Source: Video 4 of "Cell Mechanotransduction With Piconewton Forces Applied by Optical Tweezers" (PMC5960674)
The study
The authors hold a 3.5 µm polystyrene bead in an oscillating infrared optical trap and push it vertically against the membrane of cultured NG108-15 cells (mouse neuroblastoma × rat glioma hybrid, plated in Neurobasal/B27 to induce neuronal differentiation), measuring force and indentation and observing the cell's response.

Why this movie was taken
To follow a cell under prolonged (1–3 min) low-strength stimulation, described as repeated trains of weak pulses at half the usual trap stiffness (single weak pulses peaked at about 4–10 pN). It appears to be a single brightfield view, with no fluorescent marker, through a 60x objective; experiments were at 37 °C. The printed clock runs from 00:00 to 03:11, apparently min:s, over 240 frames (about 0.8 s apart if evenly spaced). No scale bar is visible, and no label marks the bead or the contact site. The file has no descriptive caption; it was identified from the text and file order.

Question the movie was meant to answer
Does the cell's appearance or shape change during prolonged weak mechanical stimulation, and if so where and when?

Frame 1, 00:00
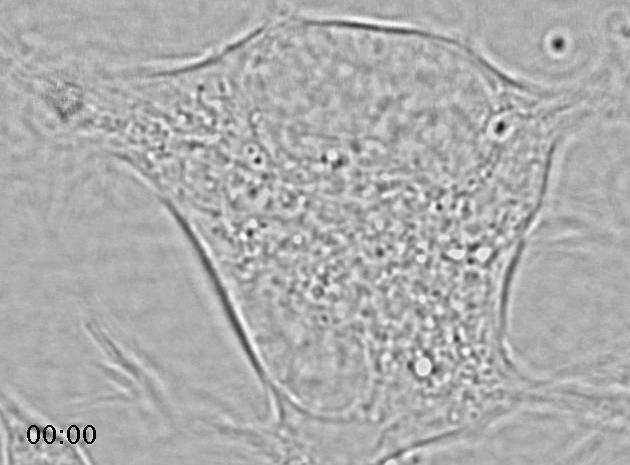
This flattened NG108-15 cell is held under tension between its adhesions and the contractile actin cortex beneath its membrane. Its inward-curving margins run between pointed corners that taper into thin processes. In other adherent cells this shape arises where actomyosin cables pull the edge inward between anchored sites, and that is probably the case here. Dense refractile granules, likely mitochondria, lysosomes, lipid droplets and other vesicles, fill the central cytoplasm and extend into the process at one corner. The broad, smoother area beneath the domed margin probably holds the nucleus, which excludes these organelles. A second smooth, rounded area at the opposite end could be another nucleus or an organelle-poor region.

The experiment asks whether repeated pushes of a few piconewtons, too weak to deform the whole cell, can build up into a response. A push bends the membrane and loads the cortex; in other cells, such loading can open mechanosensitive channels, admit calcium and alter actomyosin contraction or adhesion. Brightfield can reveal only the shape and organelle movements that follow.

At the start the cell is well spread and intact, with smooth margins and no blebs or obvious retraction. Round, haloed particles lie on the cell and beside it, but none can be confirmed as the trapped bead.

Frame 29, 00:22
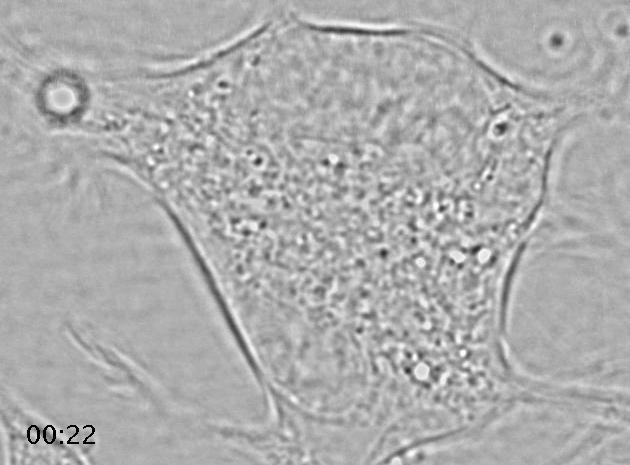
The cell is now being probed at the base of the process on its granule-rich corner, and its thick cortex is bearing the load without visible change. The round body over that process shows a bright-centred ring at 00:06-00:08, fades to a faint patch, and brightens again from 00:22, while barely moving sideways, as expected of a trapped bead moving vertically through focus. This corrects my earlier note that no bead could be identified. Its optical change reports bead height, not membrane contact or indentation.

The thick margins keep their curvature, and the process neither retracts nor blebs, so actomyosin tension and adhesions are probably still balanced, although calcium entry or small indentations would be invisible here. Only the thinnest membrane changes: a faint curved edge beside the process, visible at the start, breaks into a short fan of lines by about 00:10. It may be a thin sheet giving way to retraction fibres, or a change of focus. Granules rearrange slightly, consistent with motor transport and cytoskeletal agitation.

Away from the bead, thin folds beyond the long concave margin shift outward from the cell. They may be ruffles of a thin lamella, the cell's own or a neighbour's; nothing yet ties them to the stimulus.

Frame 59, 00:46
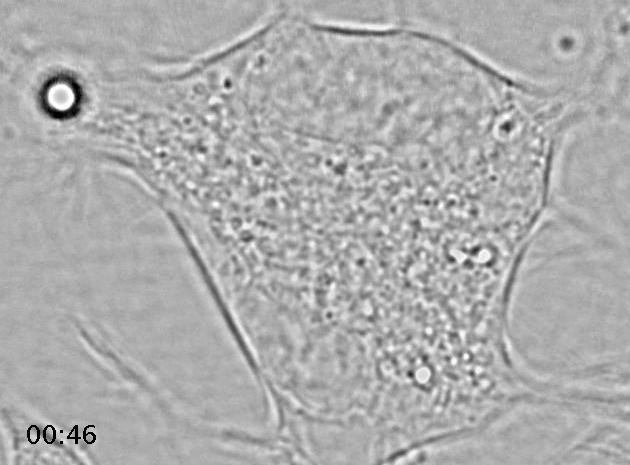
The cell keeps its overall tension balance through this stretch of weak stimulation. The process under the bead neither retracts, thickens nor blebs, and the long concave margin stays anchored at the same corners. The bead loses its ring at about 00:25, stays faint and mottled for about 20 s, then returns as a strong, bright-centred ring at 00:46. That shows a change in bead height relative to the focal plane, but does not separate membrane contact from withdrawal. The loss of the ring is followed by no reshaping of the edge below the bead, which keeps only its short fan of lines.

Small shifts along the domed margin and its neighbouring corner are less than about half a micrometre and are partly shared by a neighbouring cell, so drift or refocusing can account for much of them. Granules keep rearranging locally with no net flow toward or away from the bead.

The smooth area at the opposite end briefly shows a rounded border, which makes a second nucleus more plausible but unproven. The thin folds outside the cell stop moving outward and shift slightly back, so their earlier outward motion did not persist.

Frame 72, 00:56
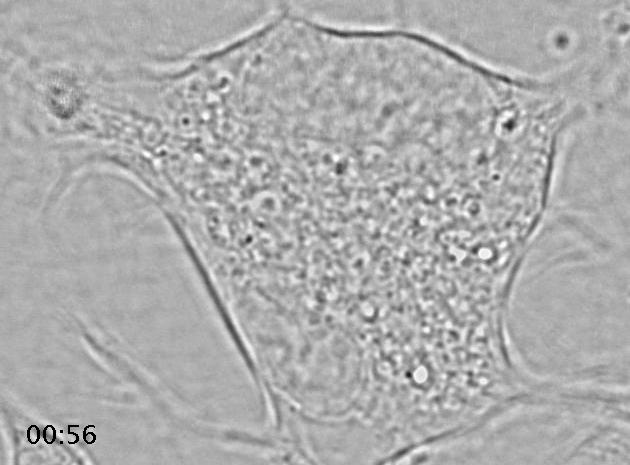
The cell remodels the thin edge beside the stimulated process. Between about 00:50 and 00:56 its concave margin there gains a thin, smooth continuation that arches outward beneath the bead, where only a faint fan of fine lines had been visible just before. Thin membrane or retraction fibres may be gathering into a tensioned edge between adhesions, as actin-rich edges do in other cells.

The bead loses its strong ring between 00:47 and 00:49, before the arch appears. That order allows a response to the bead, but the previous ring loss at 00:25 was followed by no arch, so cause is not shown. The nuclear-sized area at the opposite end and many granules also change in sharpness, so refocusing could have exposed part of the edge.

On the other side of the cell body the domed margin begins to sink inward by a few tenths of a micrometre, while its corners hold. Slight cortical contraction could do this, though the shift is still small. There is no blebbing or whole-cell retraction. The opposite smooth area keeps a rounded border for several seconds, strengthening the case for a second nucleus.

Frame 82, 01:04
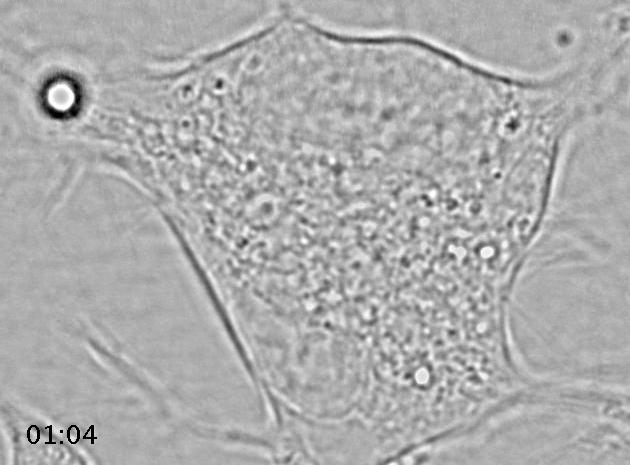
The cell is drawing in its domed margin, on the side away from the bead, while the thin edge beside the stimulated process is remodelled. Between 00:56 and 01:04 the dome sinks inward by about half a micrometre, scaled from the 3.5 µm bead, and the presumed nucleus beneath it begins to shift the same way. Neighbouring cells stay nearly still, so drift does not explain it. Cortical contraction along the dome, or a pull from the opposite side of the cell, could move margin and nucleus together.

Below the bead, the smooth arch loses its continuous curve between about 00:58 and 01:00. Its outer limb straightens into one or two fine lines that meet the cell margin at an angle and persist to 01:04. A curved free edge suggests a thin sheet pulled inward between anchors, while straight lines suggest strands under tension, so the sheet may have drawn back and left retraction fibres.

The bead changes gradually from a mottled patch to a faint ring, then abruptly shows its strong ring between 01:03 and 01:04. Both the straightening and the dome's retreat came first, so this bead move triggered neither. The process neither blebs nor retracts.

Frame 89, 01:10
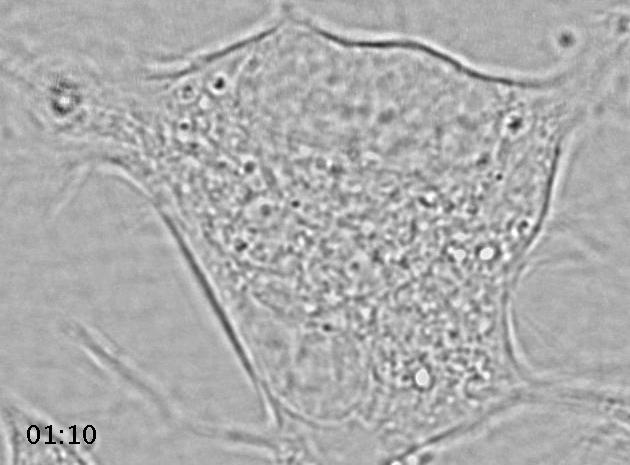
The cell continues to shift its body away from the dome. By 01:10 the domed margin lies about 1 µm inside its starting position, and the nucleus and central granules have moved the same way by roughly half a micrometre, while the pointed corners and neighbouring cells move far less. The outline, nucleus and granules move together, so a focus change cannot account for it. The moving parts could be pulled by contraction on the side of the long concave margin, or pushed by contraction of the dome's cortex.

At the stimulated process the cell carries another change in bead height without a matching change at the nearby edge. The bead keeps its strong ring until about 01:06, softens at 01:07 and is a mottled patch by 01:09, yet the angled fine lines and the curved margin beneath it persist. This fits retraction fibres anchored to the substrate, and argues against the edge following each bead move within seconds. The dome's retreat also runs smoothly across this bead cycle, so it is not locked to it, although a slower, cumulative response remains possible. The cell neither blebs nor retracts its process.

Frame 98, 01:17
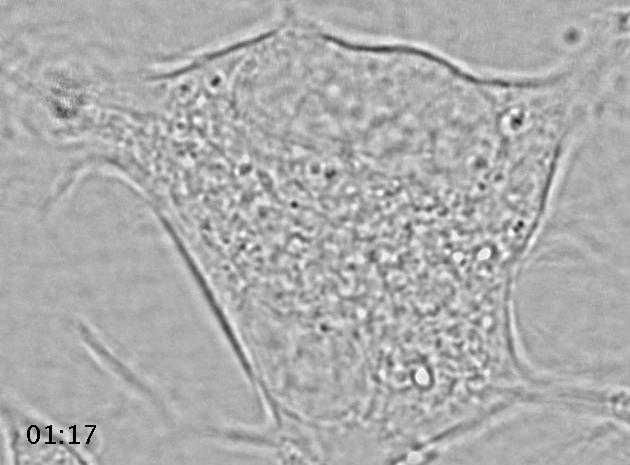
The cell body now moves as one toward the long concave margin. Between 01:10 and 01:17 the nucleus travels about 0.6 µm in that direction, the central granules follow, the dome sinks further, and the long margin itself begins to bulge outward. Because the dome retreats while the opposite margin advances, the body is being displaced between its anchored corners and not simply shrinking. Neighbouring cells do not share the movement. Contraction of the dome's cortex, stronger pull on the opposite side, or loosening of adhesions at the dome could each do this.

The thin edge beside the stimulated process bows again into a continuous arch: the angled lines persist to about 01:12, then give way over several seconds to a smooth curve joining the thicker margin by 01:17. This weakens my reading that the sheet had drawn back for good; a flexible membrane edge that slackens and tightens between anchors, or moves in and out of focus, fits better.

The bead stays mottled throughout, with its strong ring lost about 10 s earlier, so no visible bead excursion accompanies this faster movement. The process does not bleb or retract.

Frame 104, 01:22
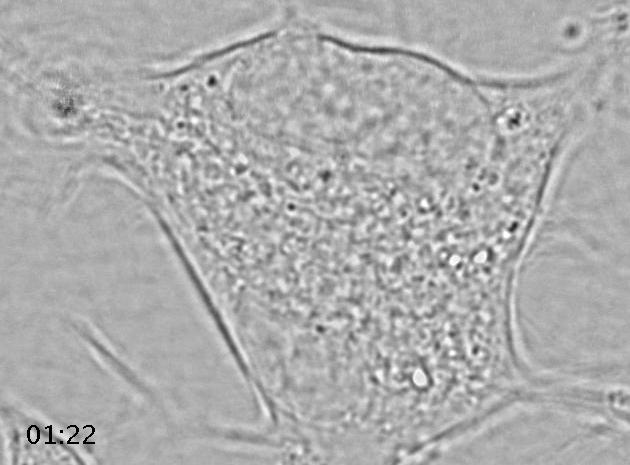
The cell body keeps sliding toward the long concave margin, at roughly 5 µm/min for the nucleus. The long margin bulges outward by about another third of a micrometre, the dome sinks further, and the far margin now starts to move inward, so all three sides shift the same way. Spontaneous nuclear movements in rat glioma cells are typically near 30 µm/h [PMC3972233], about ten times slower. That comparison favours a mechanical shift of the whole body, driven by contraction or release of tension, over ordinary nuclear migration.

The thin edge beside the stimulated process loses its continuous arch again. The arch holds until about 01:19, then its outer limb fades, leaving faint, straighter lines fanning from the margin by 01:22. The advancing margin may be slackening this edge, though a focus change could contribute, because the opposite smooth area's border fades over the same seconds. The bead stays mottled throughout, so no visible change in its height marks either event, although weaker pulses could still act.

Under the domed margin the nuclear-sized area gains a sharper side boundary next to the large vesicle, supporting its identification as a nucleus. The process neither retracts nor blebs.

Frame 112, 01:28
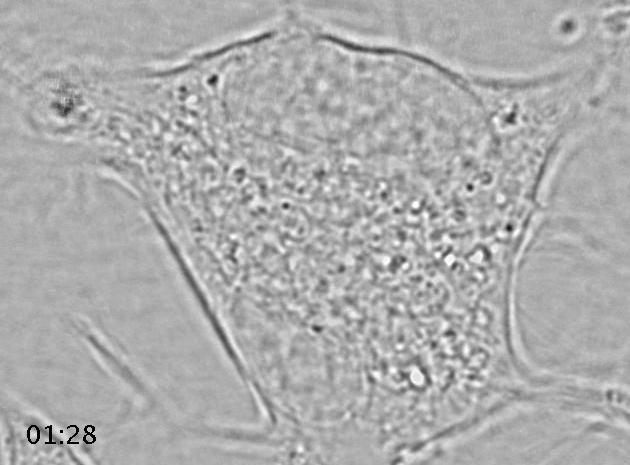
The cell body's slide reaches the far margin, which is drawn inward by about half a micrometre between 01:22 and 01:28 as the long concave margin bulges outward by a similar amount. As it retreats, the previously smooth far margin develops a small kink with a short outward point by 01:27. Fine strands run outward from this region, so the point is probably a spot still tethered to the substrate or to a neighbour while the edge on either side is pulled back.

Nucleus and central granules move with the margins, whereas neighbouring cells stay nearly in place. The common displacement of the granules is therefore real movement of the cell body, not drift.

Near the bead, the process neither retracts nor blebs and the thin arch does not return. The bead stays mottled, giving no sign of a large height change, so this movement is not paced by visible bead excursions. Both smooth areas show clearer rounded borders by 01:28, making two nuclei more plausible, and several granules turn from dark spots to rings; a small focus shift probably overlies the real motion.

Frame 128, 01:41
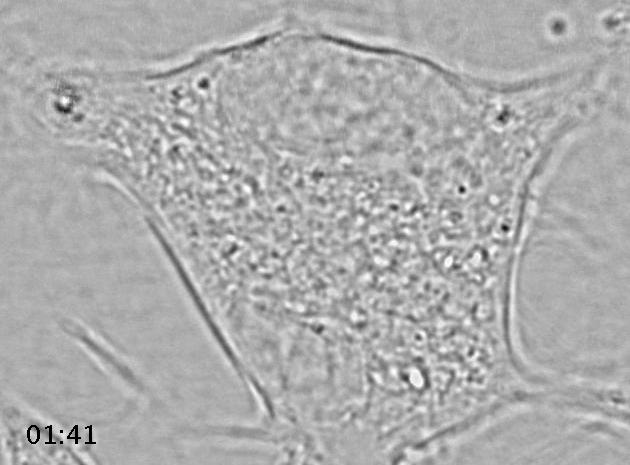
The cell body reaches the end of its excursion toward the long concave margin. By about 01:35-01:41 the nucleus lies roughly 2 µm from its starting position, the domed margin is drawn in by nearly 2 µm, the long concave margin bulges out by a similar amount, and the far margin has bowed inward. Body and margins have shifted together while the corners and the neighbouring cells moved much less, so this is a displacement of the cell body between its anchors, not drift or focus. The far kink fades as the edge is drawn farther in; its tether may have yielded, or the outward point may have left focus.

The bead passes from mottled to a faint ring by 01:31 and a strong ring at 01:32, and is mottled again by 01:34; a small bright centre returns at 01:41. Most of the body's displacement was complete before this excursion, so it did not trigger it. The nearby margin keeps its curve, the process neither retracts nor blebs, and the thin arch has not reappeared. Arches had followed only two of the earlier ring losses, after about 5 and 10 s, so a repeatable delayed response is unlikely, though a slow, cumulative one remains possible.

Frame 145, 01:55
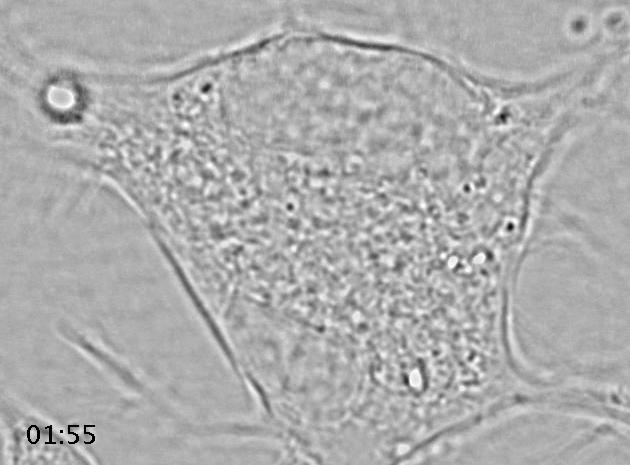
The cell body reverses direction. Between 01:41 and 01:55 the nucleus moves back toward the far side by about half a micrometre and the domed margin rises outward again, while the long concave margin stays bulged. An elastic return, as an asymmetric contraction relaxes, would look like this, but so would a new pull from the far side.

At the same time the base of the stimulated process starts to swing sideways toward the long margin, by about half a micrometre, whereas a small dark granule next to the bead stays put. The process is therefore bending between its base and the bead, probably because the cell body moves more easily than the attached process. It neither retracts nor blebs. The nearby concave margin now continues smoothly outward along the process, above faint fan-like lines, instead of curving away from it as the earlier arches did.

The bead shows a strong ring at 01:43, is mottled from 01:46 to 01:52, and shows the ring again by 01:55, so the visible height changes now come about every 11-12 s. The body's return spans both excursions smoothly. On the far side the kink has reappeared at the same place as the edge moves back out, which supports a persisting attachment there.

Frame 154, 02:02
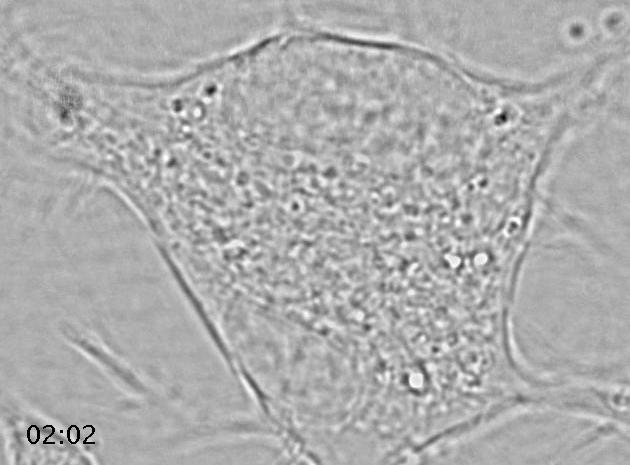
The cell keeps returning toward its starting position while the base of its stimulated process is drawn sideways. On the bead's domed-margin side, the thin edge between the process and the dome becomes a clearer continuous line and moves inward by roughly half a micrometre by 02:02. Granules at the base of the process shift the same way by about a quarter of a micrometre, far more than the neighbouring cells, so the base is bending toward the long concave margin. Cortical tension between process and dome, or continued pull from the bulged long margin, could do this.

The bead holds its strong ring to 01:56, loses most of it by 01:57, and settles to a mottled patch by 01:59. The sideways movement began before this excursion, so this bead move did not start it. The process neither blebs nor shortens. On its other side, the margin continues as a smooth line along the process, above a faint fan of lines.

The nucleus moves a further quarter of a micrometre back toward the far side, and the dome keeps rising. The far margin's kink smooths out again while nearby granules turn from dark spots into ringed spots, so focus may contribute to that change.

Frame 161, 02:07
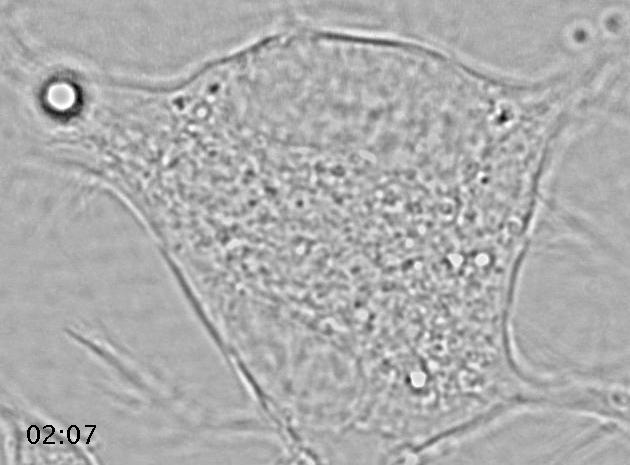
The cell body continues its return: the nucleus moves about another third of a micrometre toward the far side, and the domed margin rises outward by a similar amount. The long concave margin stays bulged and the base of the stimulated process stays bent toward it, so the two ends of the cell do not relax together. Uneven adhesion along the margins could explain that.

The bead stays mottled until about 02:04, gains a small bright centre by 02:06, and shows a strong ring by 02:07. Strong rings have now returned at about 01:32, 01:43, 01:55 and 02:07. Such regular timing points to the trap, rather than the cell, setting the bead's height, although the ring still does not show when the bead touches the membrane. The body's steady return carries no matching 12 s rhythm, so individual pushes are not driving it.

The thin edge on the domed-margin side keeps its inward dip, and the margin below the bead runs on smoothly along the process above the faint fan. The process neither retracts nor blebs. Central granules turn from ringed back to dark spots, while the opposite smooth area's rounded border becomes clearer, so focus also shifts slightly.

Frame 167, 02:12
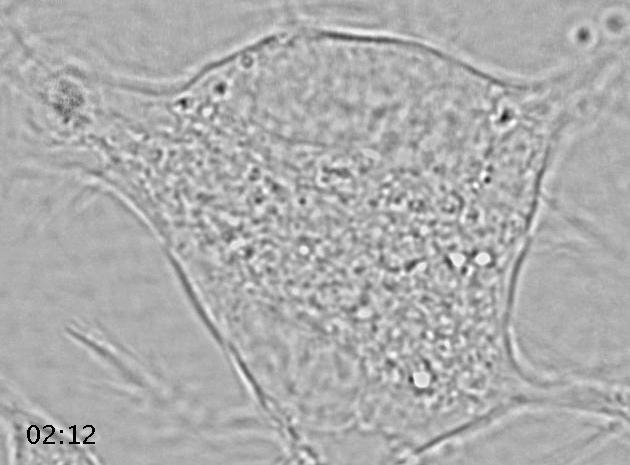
The cell takes the end of another push-cycle while its slow recovery goes on. Between 02:07 and 02:12 the domed margin rises slightly further and the nucleus edges back toward the far side, whereas the long concave margin stays bulged. At the stimulated process the smooth edge and faint fan below the bead hold, and nothing blebs or retracts. The bead keeps its strong ring to 02:08, fades at 02:09 and is mottled from 02:10, about 12 s after the previous loss, again as expected if the trap sets its height.

A small ring-shaped vesicle becomes visible just inside the domed margin between 02:09 and 02:10 and stays there. A newly internalised vesicle is conceivable, but within the same second neighbouring granules darken and the inner boundary of the presumed nucleus sharpens, so a pre-existing vesicle probably came into focus. That boundary strengthens the case for a nucleus beneath the dome.

This optical change coincides with the bead's loss of its ring, so changes timed to the bead are not by themselves evidence of mechanotransduction. The thin edge on the dome side of the process broadens and fades but keeps its inward position.

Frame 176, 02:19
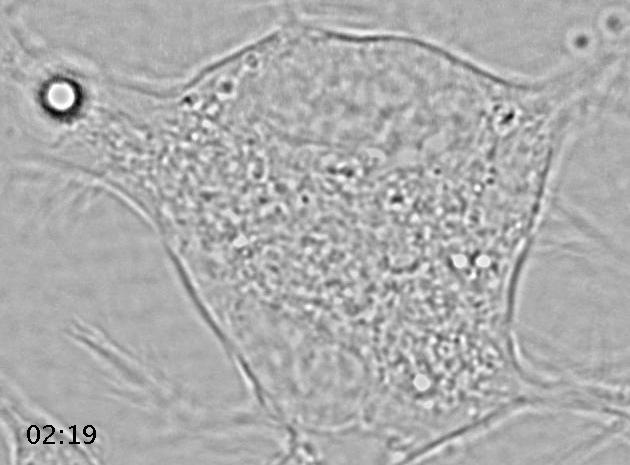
The cell body has largely returned by 02:19, about 40 s after its greatest displacement. Most of the nucleus's sideways shift is undone, and the domed margin's flank is back to within about half a micrometre of where it began. The margin nearer the dome's top corner lags behind and shows a shallow inward dip. Local cortical tension or an attachment could be holding that stretch in. The long concave margin is still bulged, so the recovery is uneven.

The stimulated process remains bent: its base, and the thin margin on its dome side, stay shifted toward the long concave side. Beneath the bead the smooth edge runs on along the process above a persisting fan of fine lines, as it has since about 01:55. The bead is mottled to 02:15, nearly lost at 02:17 and strongly ringed by 02:19, again about 12 s after the previous ring, without a matching change in the edge.

Dark vesicles near the dome become ringed, and the opposite smooth area gains a rounded border with an inner ring, possibly a nucleolus or vacuole; a focus shift probably exposes these details. The cell neither blebs nor retracts its process.

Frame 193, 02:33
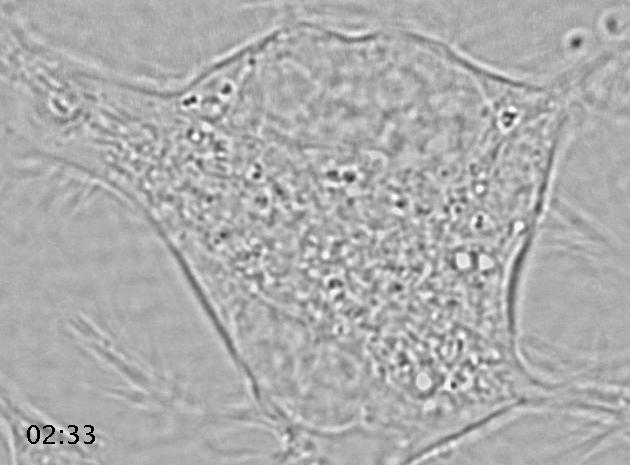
The cell's clearest shape change is now at the domed margin, away from the bead. The shallow dip seen at 02:19 sharpens gradually from about 02:27 and becomes a distinct notch between two gentle bulges by 02:33. The dome's flank keeps rising outward toward its starting position, while the notched stretch stays about 1 µm inside its own. The notch therefore forms largely because one stretch fails to return with its neighbours, not because the membrane is freshly pulled in. A cortical tether, an internal attachment or lasting local contraction could hold it, though a ruffle is also possible. Nothing links it to the pushes.

The long concave margin finally begins to relax, moving inward by about half a micrometre. At the stimulated process, the smooth edge and its fan of fine lines persist, and the base stays bent. The bead is mottled from 02:22 to 02:28, strongly ringed at 02:31 and faint again by 02:33, so the edge does not follow the bead's height. The process neither retracts nor blebs.

Vesicles near the dome darken and the presumed nucleus's side boundary sharpens, which suggests a further focus shift.

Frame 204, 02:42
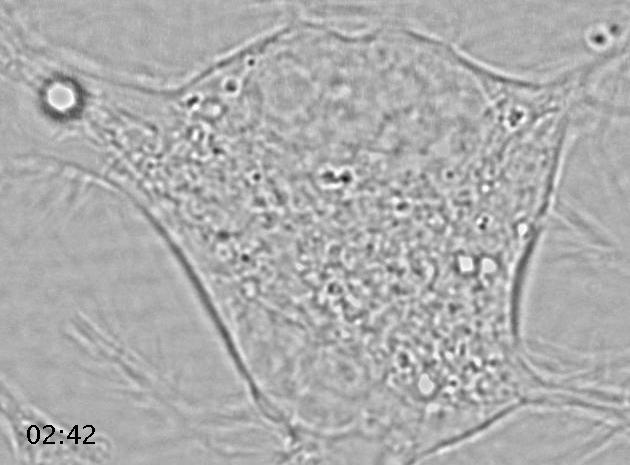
The cell bears another push cycle with its stimulated process still attached and its base still bent toward the long concave margin. The bead stays mottled, with a dark off-centre spot, from 02:35 to 02:39, gains a small bright centre at 02:40 and is strongly ringed by 02:42. That is about 11 s after the last strong ring, as expected of a trap-driven cycle. The smooth edge beneath it persists throughout, as it has through every excursion since 01:55. It behaves more like a standing membrane edge than a response to each push.

The far margin moves outward by about a third of a micrometre beyond the small shift shared by neighbouring cells. It has now passed its starting position, so the far side is spreading or slackening rather than merely recovering.

The notch in the domed margin also holds, though its outline is fainter by 02:42. Because it neither deepens nor spreads, a local tether or stable fold is more likely than a progressing contraction. Fading is probably focus: several granules become ringed at the same time. Granules otherwise rearrange locally without flow toward the bead.

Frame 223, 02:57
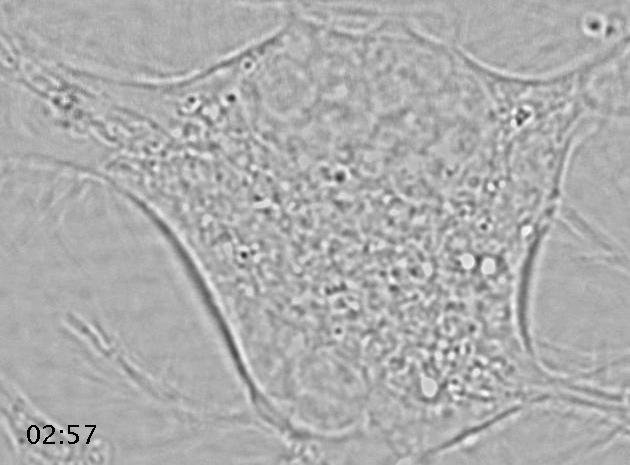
The cell extends its far margin while another push cycle passes. Between 02:42 and 02:57 that margin bows outward by about half a micrometre, several times the shift of neighbouring cells, and has joined its lower process in a continuous curve since about 02:47. Release of tension along this edge or slow lamellar spreading could produce it; nothing times it to the pushes.

The bead's ring weakens at 02:44, is gone by 02:47, returns strongly at 02:54-02:55 and is lost again by 02:57, keeping to the trap's rhythm. Without the ring, its position blends into a string of granules along the process, so the mottled patch is probably partly the cell's own organelles. They lie along an oblique strand passing under the bead, because the base of the process has swung while its outer part stayed attached. The smooth edge and fine fan below persist.

Between 02:55 and 02:57 the concave margins on both sides of the dome become smoother and brighter, and the angular bend beside the process rounds out. The dome-side margin of the process is also easing back outward, so some tension there may be relaxing; a focus shift sharpens other borders at the same time. The dome notch is less distinct among fine outer lines. No blebs form.

